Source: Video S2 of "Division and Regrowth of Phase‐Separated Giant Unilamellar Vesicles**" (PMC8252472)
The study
The authors make giant unilamellar vesicles (GUVs), cell-free synthetic compartments enclosed by one lipid bilayer, whose membrane separates into a liquid-disordered and a liquid-ordered phase. They raise the solute concentration outside, which draws water out through the membrane, and follow vesicle shape.

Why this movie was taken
It tests a lipid mixture different from the main one: 33 % SM, 33 % cholesterol and 33 % DOPC, labelled with 1 % NBD PC. Outside osmolarity is raised by enzymatic decomposition of sucrose; the paper uses invertase, which splits sucrose into glucose and fructose. The enzyme dose for this movie is not given in the text available. Single panel: confocal fluorescence (NBD PC, a fluorescent lipid, excited at 488 nm, shown green) overlaid on brightfield (grey). The text available does not say which phase NBD PC marks. The printed clock runs from 00:00 to 21:20, apparently min:s. Scale bar 10 µm.

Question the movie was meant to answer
Does the shape of a phase-separated vesicle of this lipid mixture change as outside osmolarity rises, and if so how, where and when?

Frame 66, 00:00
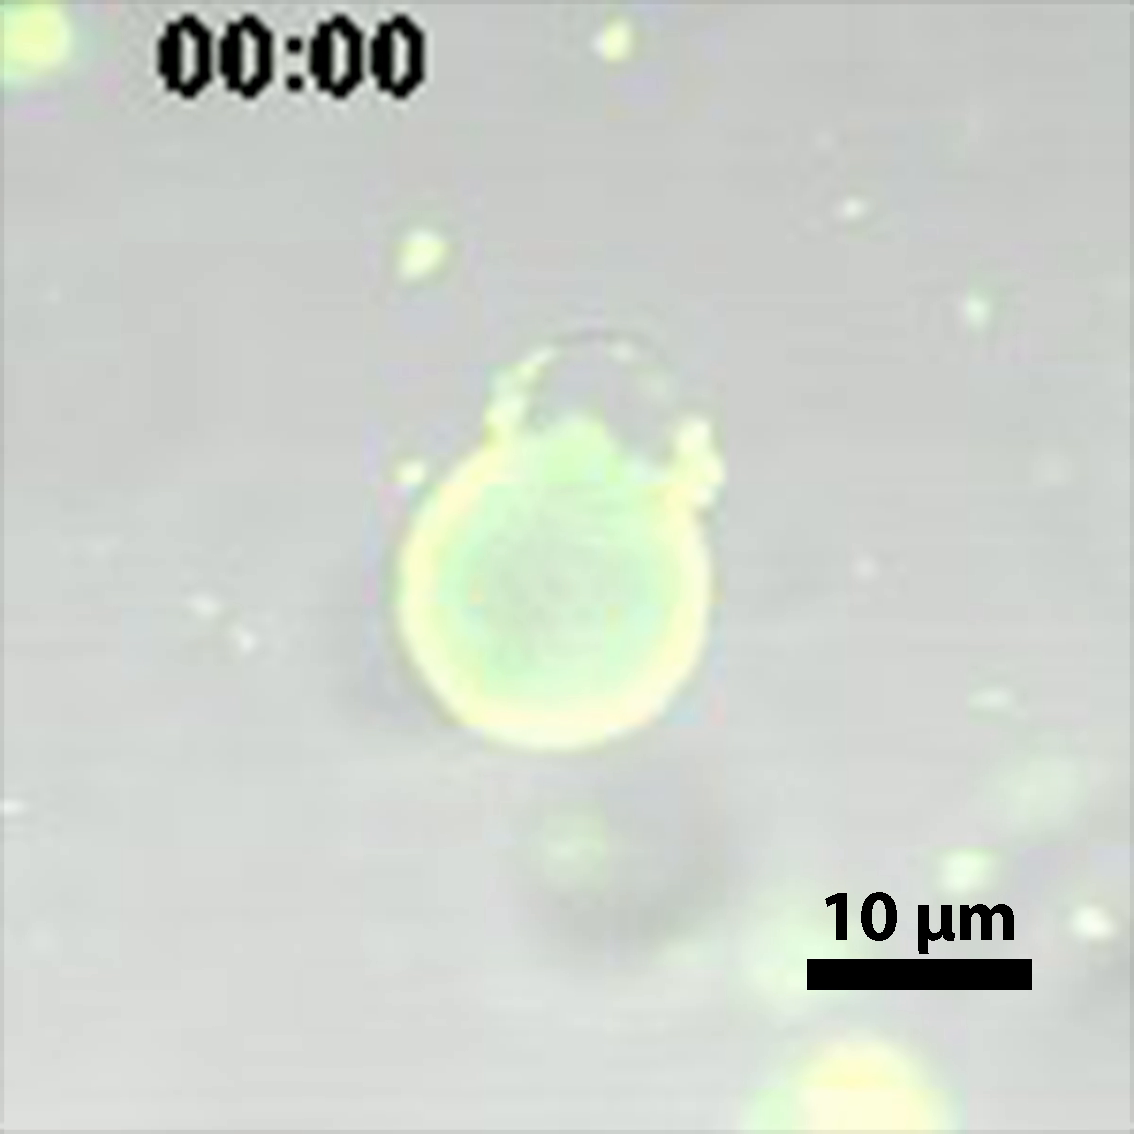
This is a cell-free giant vesicle: one lipid bilayer of SM, cholesterol and DOPC enclosing sugar solution, with no cytoskeleton or proteins to shape it. In such mixtures, SM and cholesterol generally pack into a liquid-ordered phase while DOPC enriches the liquid-disordered one. The boundary between them costs energy (line tension), so it tends to shorten, but a taut, fully inflated vesicle resists this. Invertase splits each sucrose outside into glucose and fructose, gradually raising osmolarity. Water crosses the bilayer much faster than sugars, so the vesicle should lose volume at nearly constant area, and the spare membrane could let the boundary constrict and one domain bulge outward. The movie tests whether this happens in this mixture.

The vesicle already appears divided and non-spherical. NBD PC fills the membrane of a round body about 14 µm across but is nearly absent from a smaller cap, whose thin outline is visible mainly in brightfield. The cap is probably liquid-ordered, since many fluorescent lipids are excluded from that phase, but the label's preference is not established here. The cap bulges beyond the body's curve, with the junction still wide, suggesting partial budding already. NBD PC-rich clumps, probably small attached vesicles or folded excess membrane, gather near the junction.

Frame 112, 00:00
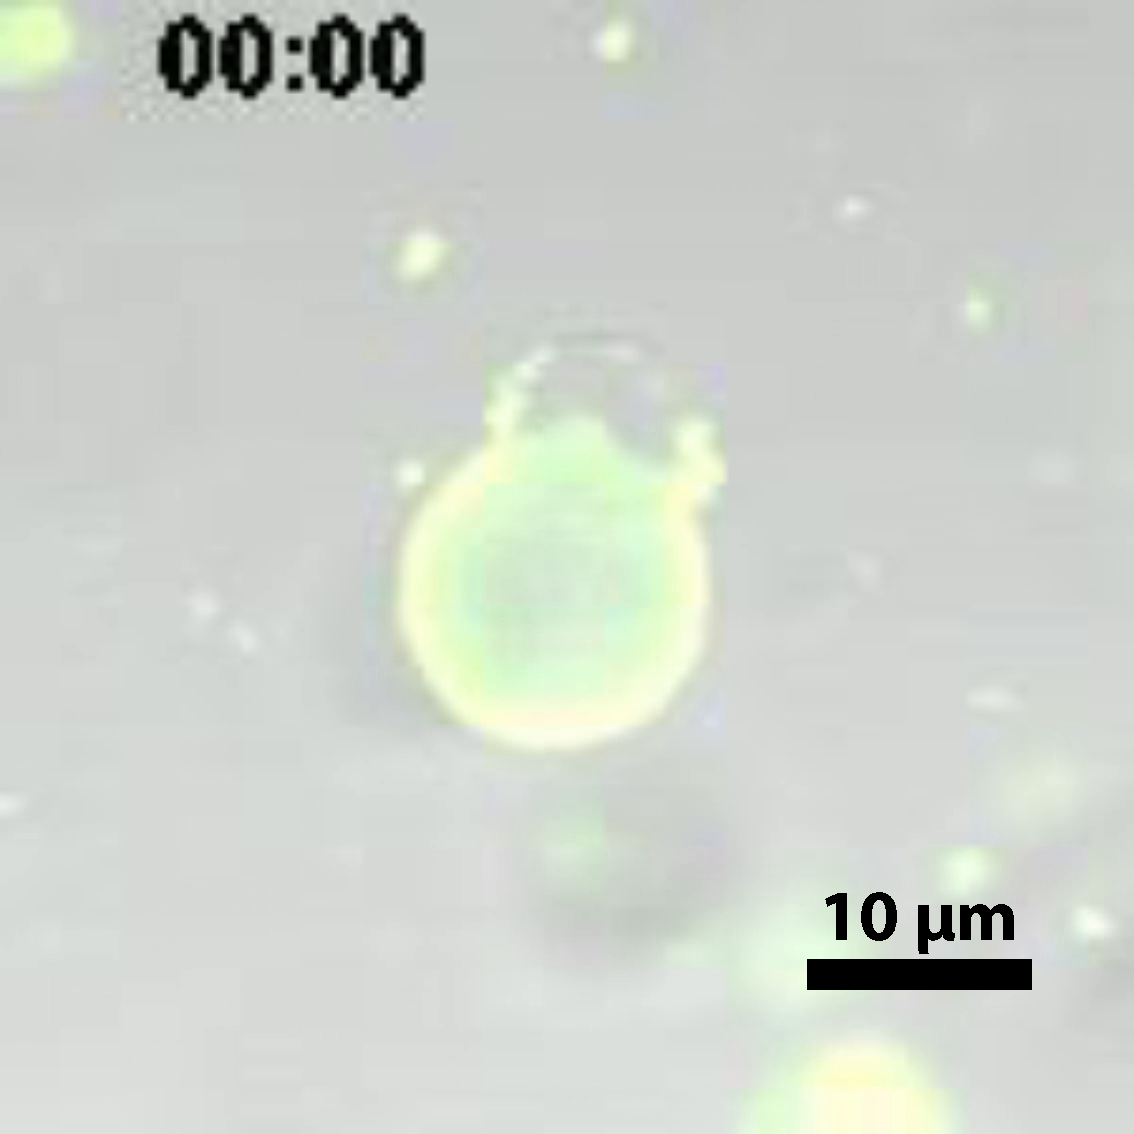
The vesicle has not visibly changed: the clock still reads 00:00, so essentially no osmotic time has passed and this frame repeats the starting state. The NBD PC-rich body keeps its round outline, the NBD PC-poor cap still bulges from it through a wide junction, and the labelled clumps remain beside that junction. Slight differences in brightness inside the body are no larger than image noise and do not indicate lipid moving between phases.

This is useful as a baseline. The partly budded shape was present when the clock started, so it cannot be credited to any osmotic rise recorded in this movie; the vesicle probably already had some spare membrane, from its preparation or from sucrose split before imaging began. Any later narrowing of the junction or rounding of the cap should be measured against this shape.

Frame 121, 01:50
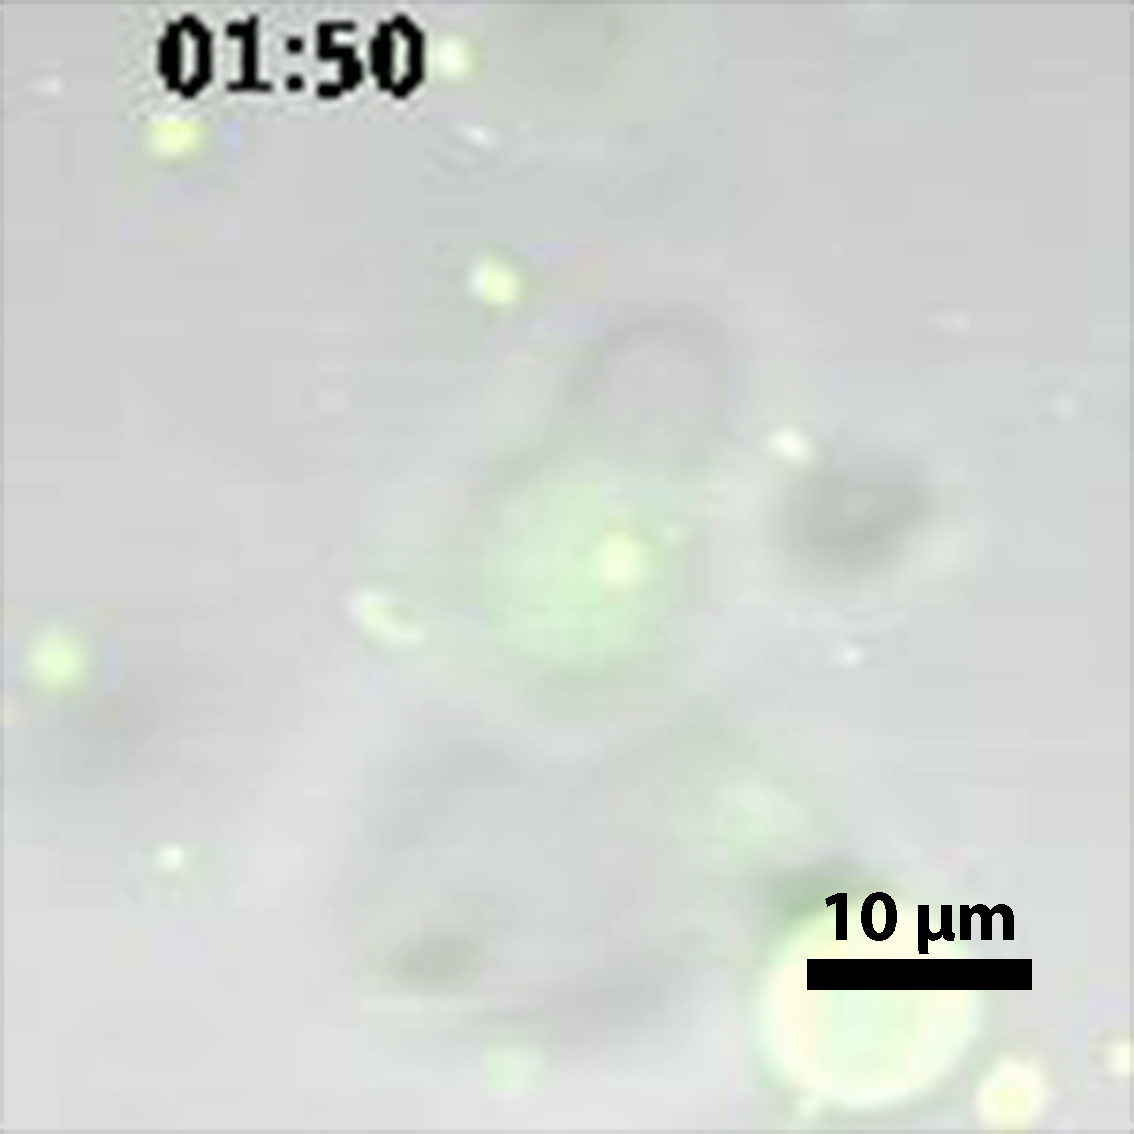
The vesicle buds further during the first minute. While the NBD PC-rich body's rim is sharp, the far edge of the NBD PC-poor cap moves outward, from about 11.8 µm to 12.8 µm from the body's centre between 00:00 and 00:30, and it reaches about 13.5 µm at 01:10. The body stays round, near 13.5 µm, so its growth does not explain this. The two outlines overlap less, and the width of the junction estimated from them falls from roughly 7–8 to 5–6 µm. Line tension shortening the domain boundary would do this if spare membrane is available. The vesicle may instead be turning, which would bring a bud that already existed into profile, and the two cannot be fully separated in one plane.

The body's later fading is not lipid loss or phase mixing: it dims at 01:00, brightens at 01:10 and dims again, as expected if the vesicle drifts through the confocal plane. At 01:50 brightfield still shows a blurred bud beside the faint body. The NBD PC-rich clumps rearrange around the junction, so they are probably small vesicles or tubules loosely tethered to a fluid membrane. Any volume loss is too small to measure here.

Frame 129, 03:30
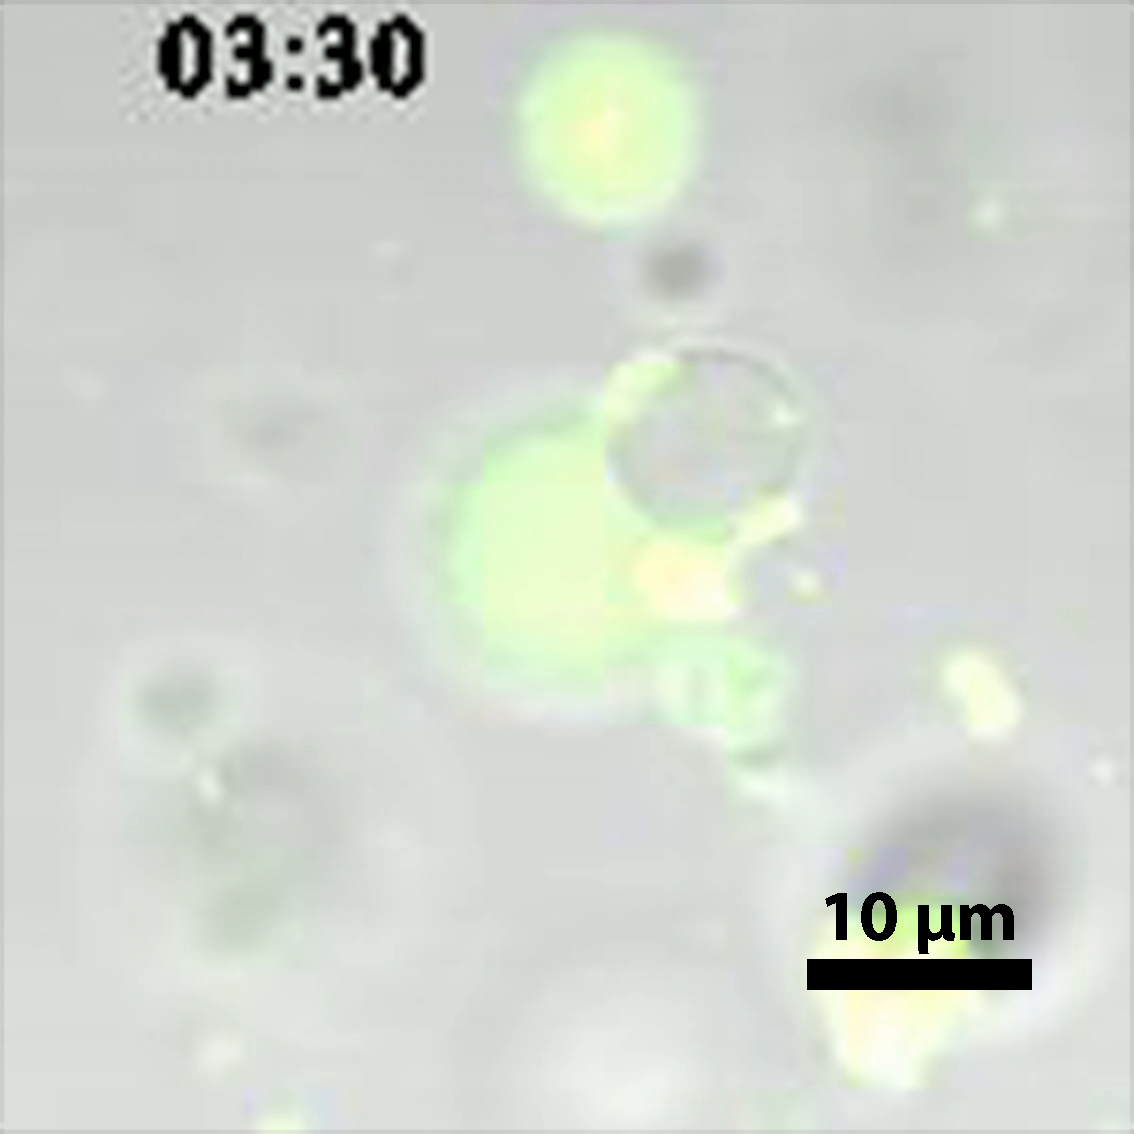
The vesicle keeps two separate domains, and the NBD PC-poor one now looks closer to a complete bud. When the vesicle returns to focus at 03:30, this domain is a nearly round compartment about 9 µm across. Its outline can be followed even where it meets the body, whose labelled region curves inward around it. This continues the outward bulging of the first minute and would fit line tension shortening the boundary. However, the two centres now lie closer together in projection than at 01:10, so the bud is partly over or under the body, which could hide a wide neck. Neither constriction nor separation is established.

The body and bud blur and the body's NBD PC signal fades up to 03:20, so any rounding in between cannot be timed, and the sudden brightening is refocusing, not lipid gain. The body's labelled width is also unreliable in this plane and says nothing firm about shrinkage. NBD PC-rich clumps flank the junction. The largest is probably a separate small vesicle: one drifts in beside the bud from about 02:20, shows a round rim at 03:10–03:20 and reaches the junction by 03:30. The patches on the bud's rim are probably attached vesicles or folded membrane.

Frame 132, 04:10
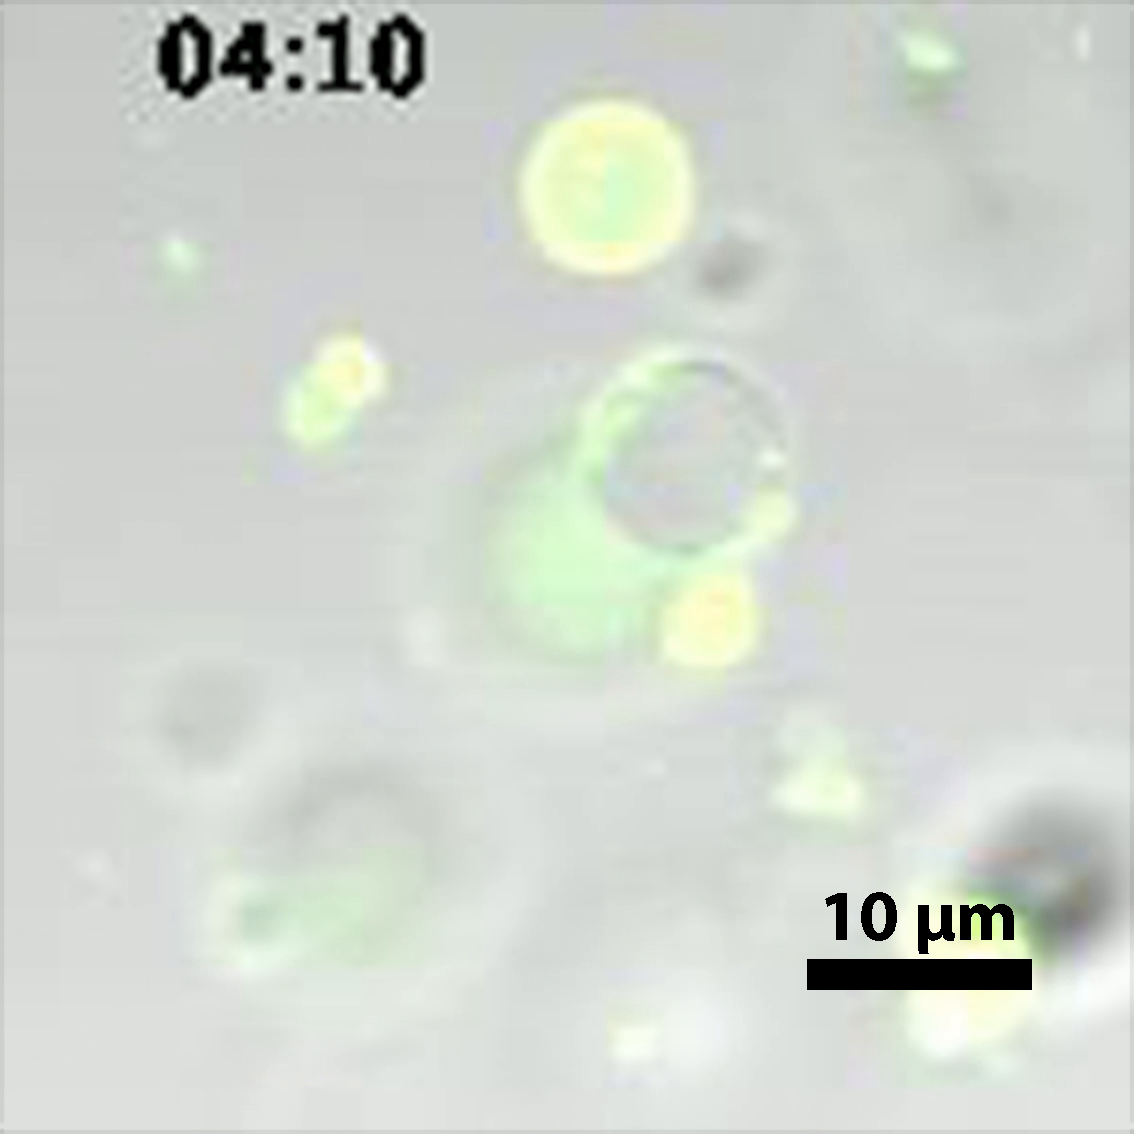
The vesicle holds its two-domain, budded shape over these 40 seconds, with no resolvable further constriction or release. The NBD PC-poor bud stays round at about 9 µm and moves with the body, so the two are still attached. The labelled area of the body shrinks and dims while its brightfield halo remains broad, which means the focal plane is cutting nearer one end of the body, not that it is rapidly losing water or lipid. Because the bud stays sharp meanwhile, the two compartments probably sit at different heights. That strengthens the overlap explanation for the bud's complete outline, and the neck could still be wide beneath it.

The bright clump beside the junction resolves at 04:00 into a small, round NBD PC-rich vesicle, which stays in place. The fainter cluster below it is separate from the body by 03:50, so it was probably only loosely adhering or passing by. Labelled patches persist along the bud's rim, probably attached membrane or parts of the domain boundary.

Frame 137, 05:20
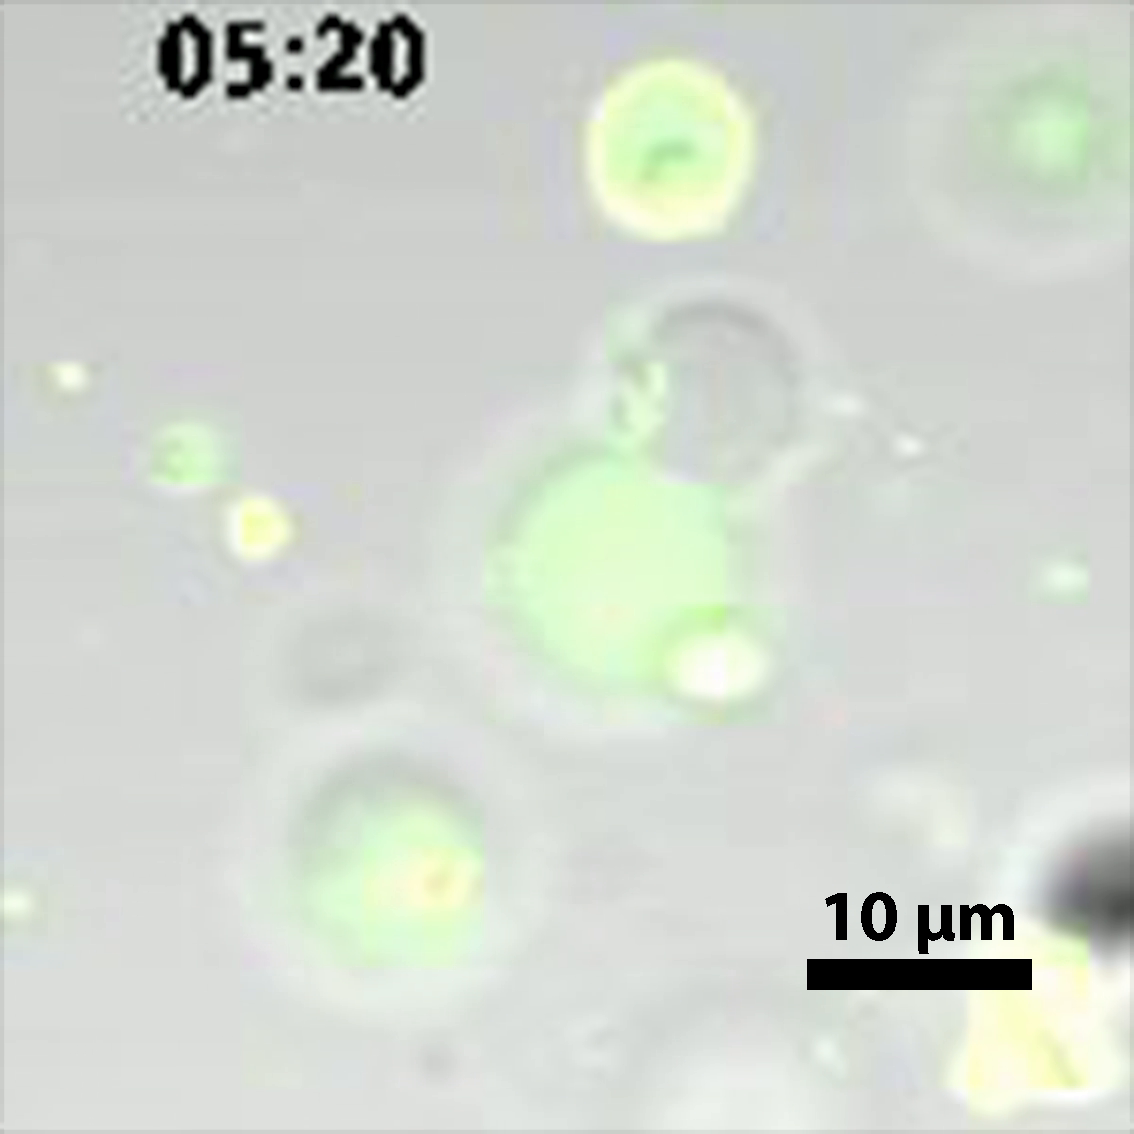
The vesicle still holds both domains, and its NBD PC-poor bud now projects more clearly beside the body instead of overlapping it. Measured in projection, the distance between the two centres grows from about 6 to nearly 9 µm, mostly by 05:00. At 05:20 the body's labelled outline is almost a full circle, with only a short contact facing the bud. A tilt of the pair into the focal plane probably explains much of this, but the contact now looks narrower than the wide junction at the start. That fits line tension constricting the boundary as lost volume frees membrane. The connection itself is unresolved, so fission cannot be claimed.

The body's brightening is refocusing, since neighbouring vesicles brighten too; its labelled width of about 11 µm therefore does not prove shrinkage. The small NBD PC-rich vesicle now sits on the body's flank away from the bud, so it probably adheres to the body rather than forming part of the neck. Labelled patches on the bud's rim also rearrange, as loosely attached membrane would.

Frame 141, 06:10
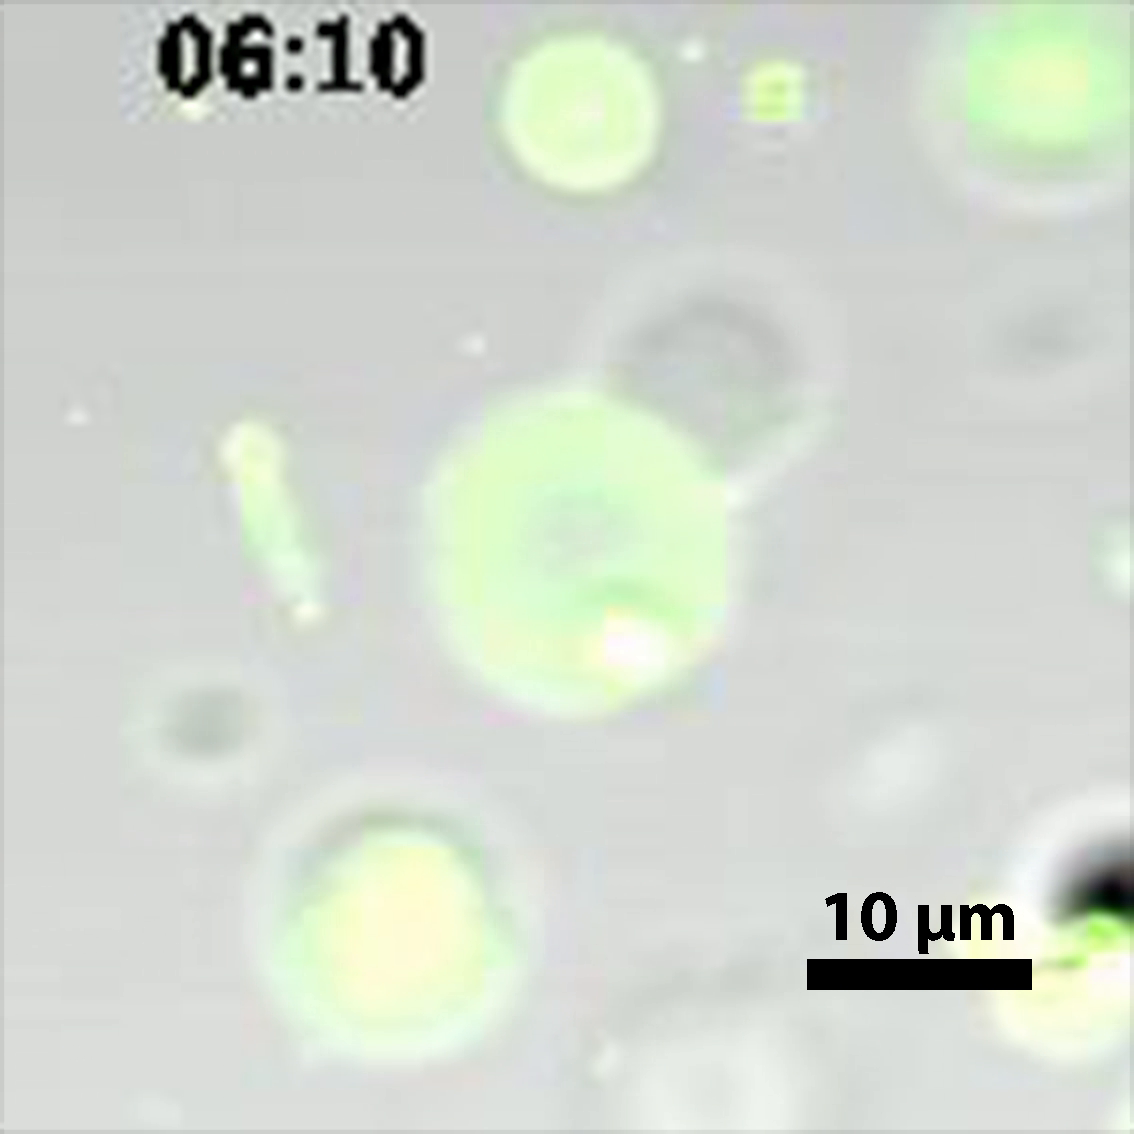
The vesicle holds its two-domain budded shape, and the NBD PC-rich body looks about as wide as at the start. As it comes back toward focus from 05:30 it spans roughly 13–15 µm, but its outline is still soft, so the width cannot show whether it has lost volume. It does show that the 11–12 µm widths noted earlier were off-equator sections, and the apparent narrowing at 05:20 is weak evidence for constriction.

At 05:30 the body's labelled surface curves inward against the NBD PC-poor bud, with labelled membrane flanking it on both sides, so the contact still looks several micrometres broad. By 06:10 the body's edge looks almost fully round, but the bud has blurred meanwhile and the centres stay about 10 µm apart, so a tilt or overlap explains this better than neck closure. The rim patches fade as the bud defocuses, while the small bright vesicle shifts inward over the body, probably still adhering as it slides or the pair turns.

